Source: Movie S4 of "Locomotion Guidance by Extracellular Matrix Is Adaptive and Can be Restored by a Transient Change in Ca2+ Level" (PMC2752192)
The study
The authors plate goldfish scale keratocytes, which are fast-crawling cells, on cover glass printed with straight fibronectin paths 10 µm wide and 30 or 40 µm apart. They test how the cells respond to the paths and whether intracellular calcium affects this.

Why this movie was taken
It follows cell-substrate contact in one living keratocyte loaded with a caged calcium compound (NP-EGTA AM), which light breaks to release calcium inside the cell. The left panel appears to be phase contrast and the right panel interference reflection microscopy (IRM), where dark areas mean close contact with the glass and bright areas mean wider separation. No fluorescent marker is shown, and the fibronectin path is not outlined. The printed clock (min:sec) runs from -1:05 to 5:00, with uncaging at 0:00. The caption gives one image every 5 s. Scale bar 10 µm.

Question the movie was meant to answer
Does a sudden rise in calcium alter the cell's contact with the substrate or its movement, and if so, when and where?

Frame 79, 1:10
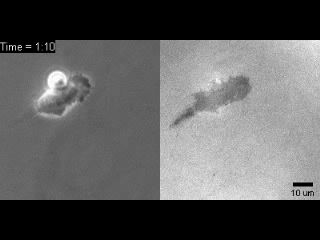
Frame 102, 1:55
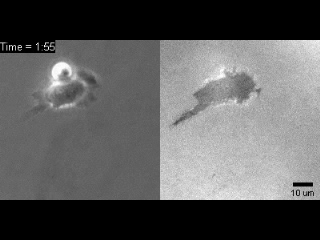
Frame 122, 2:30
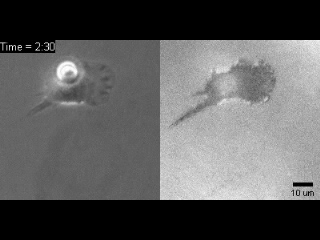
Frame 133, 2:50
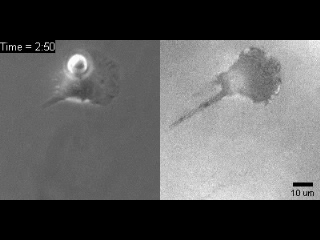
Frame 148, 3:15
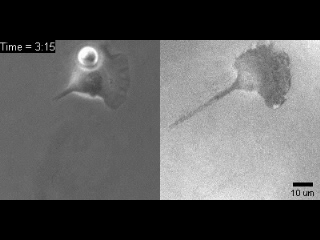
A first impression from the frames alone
The cell crosses the path without following it, then restarts along its axis after the disturbance. Seen: baseline heading is nearly 50° from the band axis, and the cell keeps that heading while its front first moves onto the band. After protrusion fails and contact shrinks to a strip mostly over the band, protrusion restarts at one end and the cell moves parallel to the band. Inference: temporary loss of the broad front may erase polarity and let the adhesion footprint choose a new axis, so guidance would need a reset rather than only contact with the path. The anchored tail alone could also set the axis, and only one cell is shown.

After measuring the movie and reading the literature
Calcium burst turns crossing cell onto adhesive path
One fast-crawling fish cell about to cross a printed adhesive stripe shrank after a calcium pulse until about 80% of its remaining contact lay on the stripe, then set off again roughly along it; the source paper reports this turn, and the front soon spilled past the stripe's edge.

Fish keratocytes first follow fibronectin paths and later ignore them. In this movie one cell (1 of 1) approaches a path and receives a calcium pulse. The flash frame reveals the path as a pair of lines at 31.5°. The cell body was moving at 81°, about 50° off, and stayed near 75° for the next half minute while its front moved over the path. The contact patch, unlike the body, had begun to drift toward the path axis.

The front then failed. Contact shrank from about 780 to 310 µm² by 1:40, while the share over the path rose from 24% to 82%. Over half of the early contact on the path survived, against 4% elsewhere; but more than half of the final on-path contact was newly gained, so this is not retention alone. Protrusion restarted at one end of the strip, and the cell moved at about 31-35° on average, with body headings from 6° to 46° in shorter windows. Guidance was loose and brief: by 2:45 less than half of the contact lay on the path. The tail kept the path's angle, so tail and path cannot be told apart here.

The turn is not peculiar to one cell. In Movie S1 (1 of 1 testable movie) registration with the paths falls during adaptation, jumps in the first image after uncaging, and decays again, while a control score stays near zero. Many cells are compact at that moment, which may itself lift the score. A cell on uniform fibronectin also stops and turns after uncaging; a mock-treated cell keeps roughly its course.

The source paper says nearly all of this. Fig 2B is this very cell with the path drawn; Fig 1G shows crossing cells turning along the path; Fig 1H-I and Fig 2A are controls; and the text says calcium can 'reset' direction and let sensing restart. Two tests the reader proposed, several approach angles and mock photolysis, were already reported. Cutting the tail and a calcium-free reset were not found, and cannot be run on these files.

The reader's added cause, that losing the front is itself what lets the path act, is therefore untested. Timing gives it some support, because contact concentrates on the path before regrowth. Cells treated with manganese or DTT take on path-shaped contact with no uncaging (2 of 2 movies, by eye), so a reset is not strictly required for adhesion to follow a path. Losing polarity and restarting along a lane is also known in other cells (PMC7153896). The observation is real, and it is already the paper's own result.

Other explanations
1. Authors' integrin reactivation and re-coupling of actin flow (about 45% as main cause; can act together with the above). For: active beta1 integrin and phospho-paxillin at the leading lamella after uncaging; over half of the on-band contact at 1:40 was newly gained. Against: contact is already more than half on the band by 45 s, before protrusion restarts, though fast reactivation could explain that.
2. The anchored tail sets the axis (about 25% contribution). For: the tail lies at 30-32° throughout and the body moves away from it. Against, only indirectly: S1 shows realignment by 30 s. Tail and path cannot be separated in this cell.
3. Random new direction that happens to match the band (about 5-10% for this one cell). Uniform-fibronectin cells take varied directions (Fig 1H); S1 and Fig 1G argue against this in general.
4. The cell would have turned without calcium (about 5%). For: the contact centroid drifted toward the band before uncaging. Against: the round body did not, and the mock cell crossed.
5. Drift, splicing or display artefact: rejected. Each clock image is held for about 3 frames and only distinct images were measured.

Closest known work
PMC2752192 (opened, the source): same cell, same turn, same word 'reset'; it credits integrin reactivation and does not measure contact over the path or the tail. Nearest other paper: PMC7153896 (opened, passages): MDA-MB-231 cells on fibronectin microlanes lose polarity at a lane end, compact, and repolarise along the lane; differs in having no calcium, confined cells, about 100 min rather than about 2 min, and a reversal rather than a turn from crossing. PMC8595366 (opened, passages): weakly polarised HL60 cells are easier to redirect; receptor signal in channels, not matrix. PMC10449835 (opened, passages): keratocytes switch speed modes and turn; no path or calcium reset in the passages read. PMC3086868 (search listing only): adhesion strength changes keratocyte shape. Left as new: only the timing and share of contact on the path in this one cell.

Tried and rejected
Stage drift, repeated frames and band misplacement were checked; a 2 µm panel uncertainty remains. My first segmentation dropped the tail, so contact was recomputed at three thresholds. Centroid headings near 0° after 3:00 were set aside because the cell is cut by the top edge; they do run against lasting guidance. Pure retention as the source of the strip was narrowed, because new on-band contact (588 px) exceeds kept contact (about 420 px). Shifted strips are partial nulls, since strips behind the band are vacated by forward motion anyway. S2 and S3 tracking is coarse; the S3 heading wandered between 150° and 178°. S5 and S6 were judged by eye; stage jumps occur and paths are not drawn. No count of single cells was made in S1. Eight literature searches found no separate paper on calcium-reset path following in keratocytes.

